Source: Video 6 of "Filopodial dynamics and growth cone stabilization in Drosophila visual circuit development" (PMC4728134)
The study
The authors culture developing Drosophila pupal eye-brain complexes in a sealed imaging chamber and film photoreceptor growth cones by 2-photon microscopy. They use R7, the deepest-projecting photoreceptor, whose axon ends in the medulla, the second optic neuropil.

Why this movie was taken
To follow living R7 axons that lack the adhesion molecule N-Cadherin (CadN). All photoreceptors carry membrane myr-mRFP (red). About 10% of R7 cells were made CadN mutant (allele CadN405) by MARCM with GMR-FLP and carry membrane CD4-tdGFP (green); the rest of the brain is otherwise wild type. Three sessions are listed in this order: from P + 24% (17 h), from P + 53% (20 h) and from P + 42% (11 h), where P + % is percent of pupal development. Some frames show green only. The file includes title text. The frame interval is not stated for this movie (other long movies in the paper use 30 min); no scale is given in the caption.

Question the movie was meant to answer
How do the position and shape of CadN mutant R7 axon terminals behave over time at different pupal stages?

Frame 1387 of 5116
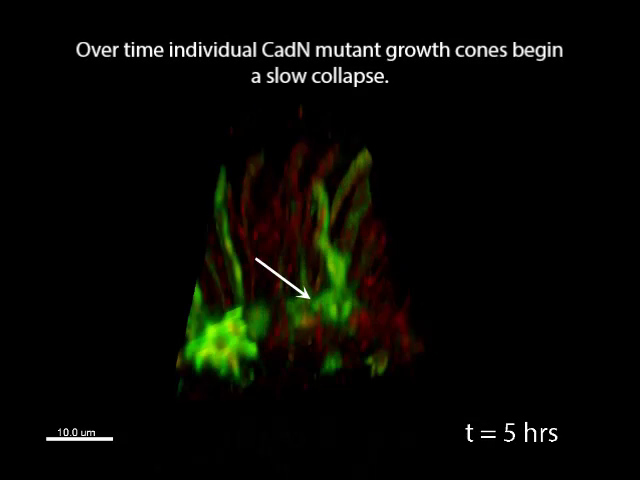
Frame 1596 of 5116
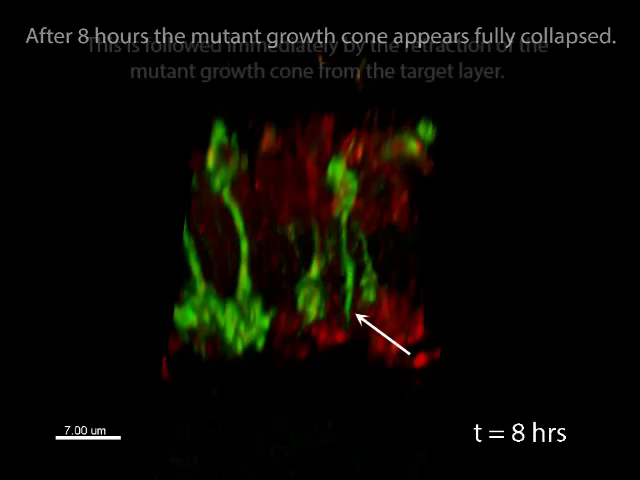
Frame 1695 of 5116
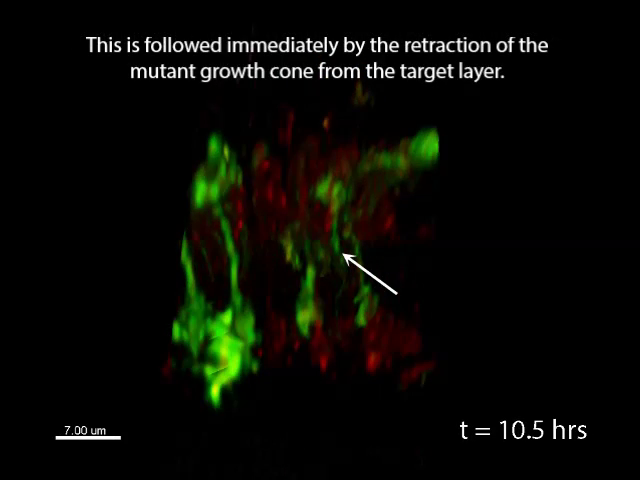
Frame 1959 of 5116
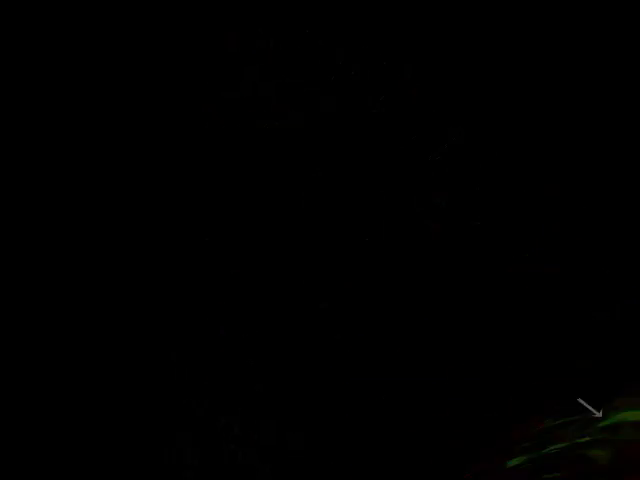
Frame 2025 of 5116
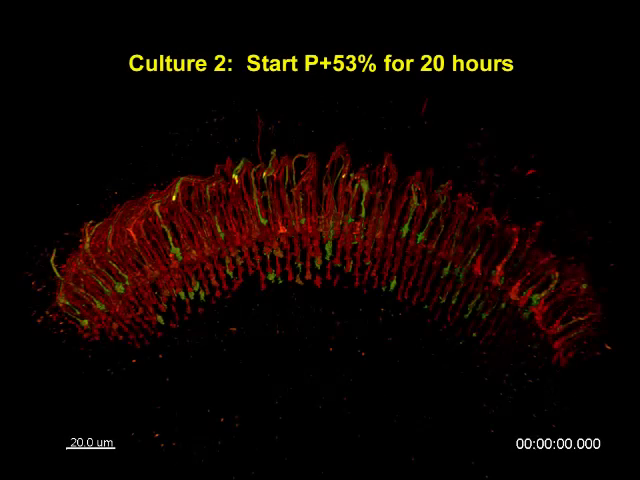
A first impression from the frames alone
Retracted axons seem to stop at a swelling the shaft already carries near R8. In frames: the first followed axon has a swelling near R8 while its tip is still at R7 (1580, 1596), and after retraction its tip lies just below that swelling (1695, 1724). In the third culture, the stump (3675) and the blunt ending alongside the second arrowed axon (4434) lie at about the depth of swellings on neighbouring axons that still reach the target. At 9 h (4884) the second followed axon also has a swelling at about that depth. Established: wild-type R7 forms a shaft varicosity from about P + 32%. Inference: retraction may be loss of the segment beyond a second, CadN-independent anchor, which would explain why axons stop there and do not leave the medulla.

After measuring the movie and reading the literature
One mutant axon retracts to its shaft swelling
In fly photoreceptor axons lacking N-Cadherin, one axon was clearly seen to draw its tip back to a shaft swelling that was already there, but others stopped short of their swelling, and the paper shows one retracting past the R8 layer and out of the medulla, so a swelling is not a firm stop.

The decisive tests could not be run: no axon was followed from before its swelling formed, and nothing marks or removes a possible anchor. The premise that mutant axons stay in the medulla came out against: the paper shows one retracting past the R8 layer and out.

R7 axons without N-Cadherin reach their layer and later retract. The first reader proposed that they stop at a swelling already on the shaft near R8.

Swellings are present. In the third culture, with the medulla arc straightened and the red bands as depth marks, 7 of 8 mutant shafts continuing past R8 are thicker there, relative to the rest of the shaft, than the thickest wild-type axon in Video 2 (median ratio 2.2 against 1.4; p = 0.005 as run, about 0.008 by hand after removing a probable duplicate wild-type trace). One mutant shaft is in the wild-type range. This is one brain against one, at P+42% and P+45%, from display-scaled pictures, and the search window was narrow, so their clustering at R8 rests mainly on the unrolled image. One wild-type axon later forms a large bump high on its shaft.

The link to stopping is weak. Of four axons with a before and an after, one is clear: in the second culture a tip 4.1 um beyond a swelling returns to 1.7-1.9 um from it while the swelling stays. A later 0.6 um value is unsafe because another strand overlies it. In the first culture a tip ends just below a blob, but a change of view enlarges that blob. A third axon still extends about 4 um beyond its swelling at 20 h, by eye. The fourth leaves the medulla.

Of six stumps inside the neuropil in the third culture, five end near R8, but two of the six end deeper than their own thick region. Four more ends lie far above R8 and may be cropped.

Two structures are probably mixed. The known varicosity forms just above the R7 terminal and later marks M3; it probably is the swelling of the second culture. The bump at the medulla edge is separate and is arrowed in wild type at P+40%.

That retraction commonly ends at a shaft region already thick is about 40% likely; that the swelling holds the axon, about 12%. A shared layer cue, or swellings left by earlier retraction and re-extension (52%, n = 23, in the paper), explain the pictures as well. Retraction to R8 is known. What remains new is small: one clear sequence and a width difference to be repeated.

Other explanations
1. Common layer cue: tips and shafts both expand where the R8 layer gives a cue, and the swelling holds nothing. For: known mistargeting to R8/M3; re-extending tips expand in several layers (Video 6 caption). Against: nothing seen. About 45%, overlaps with the best explanation.

2. Swelling is a result of earlier retraction or re-extension. For: larger in 7 of 8 mutant shafts than in the wild-type sample; the paper reports 52% (n = 23) re-extension, so culture 3 shafts may have retracted before. Against: axon C has it at the first time point, but its history is unseen. About 30%.

3. Overlay of a retracted neighbour on a passing shaft. For: paired axons in culture 3 (-3 degrees) and beside axon A; a second strand over axon C from about frame 2872. Against: shafts that look isolated (-16.6 and 6 degrees) have ratios 3.1 and 3.0. About 15% as main cause.

4. Projection, saturation or the bend at medulla entry: likely contributes in culture 1; does not explain axon C at 0 h.

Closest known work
PMC4728134 (source, opened): reports retraction to the R8 layer, exit, re-extension and the wild-type varicosity. Left as new: only that in 1 clear axon the tip returned to a swelling already present, and that 7 of 8 mutant shafts were thicker at R8 than a small wild-type sample.

Nearest other paper, PMC4846375 (opened, passages): CadN mutant R7 growth cones shift to the superficial R8 position, later M3; fixed tissue, no shaft swelling in the passages read.

PMC8205486 (opened, passages): without Ncad or Lar, R7 remain in M3; no swelling. PMC3561303 (opened, passages): presynaptic N-cadherin loss causes synapse elimination and axon retraction in mouse cultures; no stop at a varicosity found. PMC6966497 (search abstract only): boutons with mitochondria are more stable; different question. Ting 2005 and Lee 2001 known only through citations.

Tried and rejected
The claim that axons do not leave the medulla: contradicted by Figure 6-figure supplement 1. One P+32% varicosity for all three cultures: rejected, since it lies just above the R7 terminal, whereas culture 3 swellings lie at the R8 band. Culture 2 width trace lost in 6 of 16 frames, including all axon A frames after 2971, so late positions are by eye. Culture 1 depth not normalised because the view changes. A first width measure with fixed depth bands was replaced by one using local red bands, whose narrow window limits what the depths can show. Videos 4 and 7 gave no usable measurement.

